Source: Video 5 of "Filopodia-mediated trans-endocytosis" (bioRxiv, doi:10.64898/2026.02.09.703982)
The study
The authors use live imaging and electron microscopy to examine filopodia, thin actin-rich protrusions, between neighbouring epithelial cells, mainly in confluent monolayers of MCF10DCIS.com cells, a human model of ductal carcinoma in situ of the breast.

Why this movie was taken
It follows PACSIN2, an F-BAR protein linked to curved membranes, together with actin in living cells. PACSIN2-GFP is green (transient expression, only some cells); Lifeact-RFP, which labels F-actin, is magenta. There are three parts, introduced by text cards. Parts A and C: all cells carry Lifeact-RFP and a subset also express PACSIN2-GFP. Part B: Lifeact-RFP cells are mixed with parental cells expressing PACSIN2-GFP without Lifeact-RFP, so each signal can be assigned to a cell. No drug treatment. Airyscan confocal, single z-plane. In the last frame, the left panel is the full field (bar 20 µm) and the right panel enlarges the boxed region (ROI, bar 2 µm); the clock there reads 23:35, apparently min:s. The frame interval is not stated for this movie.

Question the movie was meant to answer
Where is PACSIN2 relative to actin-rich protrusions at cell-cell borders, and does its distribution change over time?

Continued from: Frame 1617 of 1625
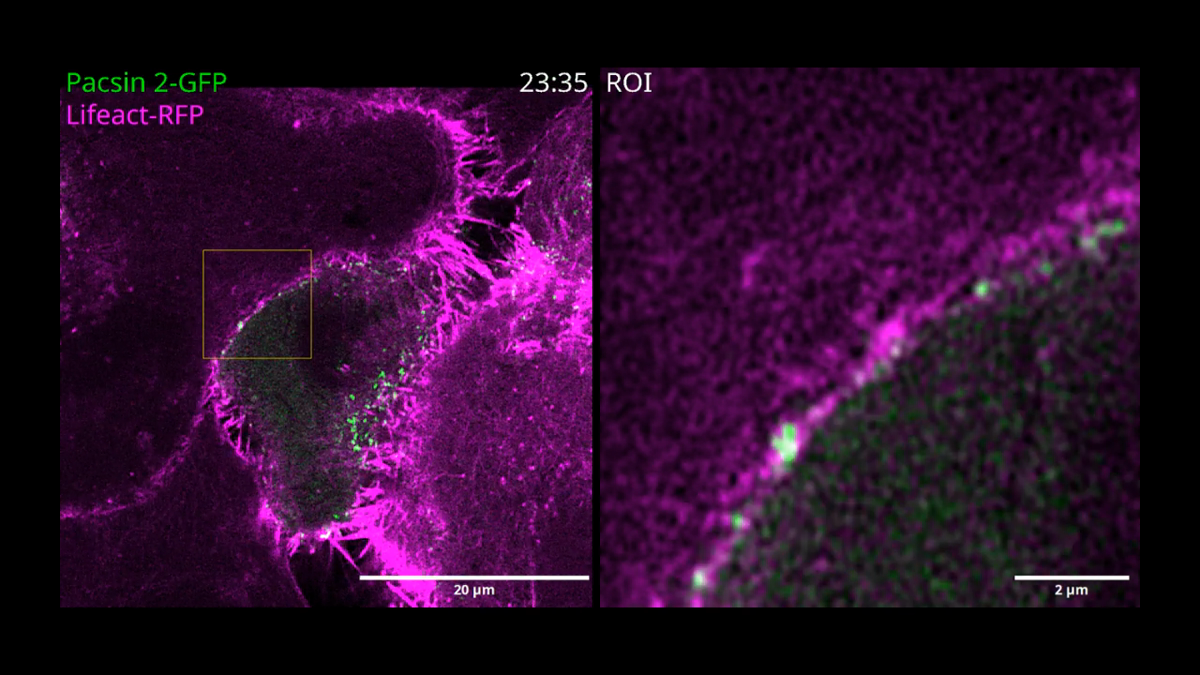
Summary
MCF10DCIS.com cells push actin-bundled filopodia into their neighbours, and the receiving cell's membrane apparently bends around them as a sleeve that PACSIN2 coats. In Part A, PACSIN2 rods line the distal part of some fingers from 03:55; fingers bearing only puncta at 11:47 are probably the ones coated at 12:34, while dense actin fans gather mostly puncta and faint streaks (14:56, 23:35). In Part B, where each label belongs to a different cell, a 5 µm Lifeact finger is already coated by the receiver's PACSIN2 at 00:00. From about 00:36 it withdraws at roughly 2.4 µm per minute and its coat shortens with it, dispersing by 01:40. A second finger, visible from 01:08, gains PACSIN2 only from about 01:40. In Part C one coat grows from a spot at the base of a finger to 2.9 µm at 06:17 while its distal actin fades. It then apparently splits at 07:04, as does its successor at 11:47, leaving deeper bodies that are gone or nearly so by 08:38 and 12:34. A short rod without visible actin persists beside the border until 19:39. PACSIN2 thus probably follows the receiver's membrane curvature; scission is plausible, but uptake is not traced.

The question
Largely answered. PACSIN2 sits as puncta along cell borders and as rods over the deeper part of some invading actin fingers. Part B (frames 801–1001) is the clearest evidence that this coat belongs to the receiver, since the finger's Lifeact and the PACSIN2 come from different cells. The distribution clearly changes: rods form, shorten, disappear and re-form over tens of seconds to minutes (frames 301–541, 801–1045), while border puncta recur. Where formation is seen, actin comes first: by about half a minute in Part B's second finger (frames 916–967), and also in Part C (frames 1321–1390) and probably Part A (frames 454–460). These are few events in one plane. Part C (frames 1321–1617) supports severing of coated structures, but uncoating or loss of focus could also explain their disappearance, and neither body is seen travelling away, so internalization is not shown.

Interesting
First, the sleeve can outlast its filopodium's visible actin. In Part C the coat lengthens while Lifeact fades from most of it, before the split, and a later rod stays without visible actin from 16:30 to 19:39; in Part A rods remain over traces of Lifeact (11:00, 14:09). Part B's finger does the opposite, losing its coat before its actin stub. Confidence is moderate; fast volumetric imaging with a receiver membrane marker and dynamin inhibition would test whether emptied tubules are the ones cut.

Second, in Part C PACSIN2 clumps lie opposite the enlarged border from 00:00 to 23:35 without becoming more numerous or clearly larger, unlike the short-lived rods. They could be clustered invaginations, earlier internalized membrane or overexpression aggregates. Confidence in their origin is low; endogenously tagged PACSIN2, endosomal and caveolar markers, and a surface-membrane pulse-chase would separate these.

Third, in Part B PACSIN2 builds into a beaded border line, most strongly after Lifeact there weakens, and this line outlasts finger coats. A separate pool may respond to junctional tension or slackened, folded membrane. Confidence is low to moderate, from one border; laser ablation or myosin inhibition, followed by electron microscopy of the same border, would test it.

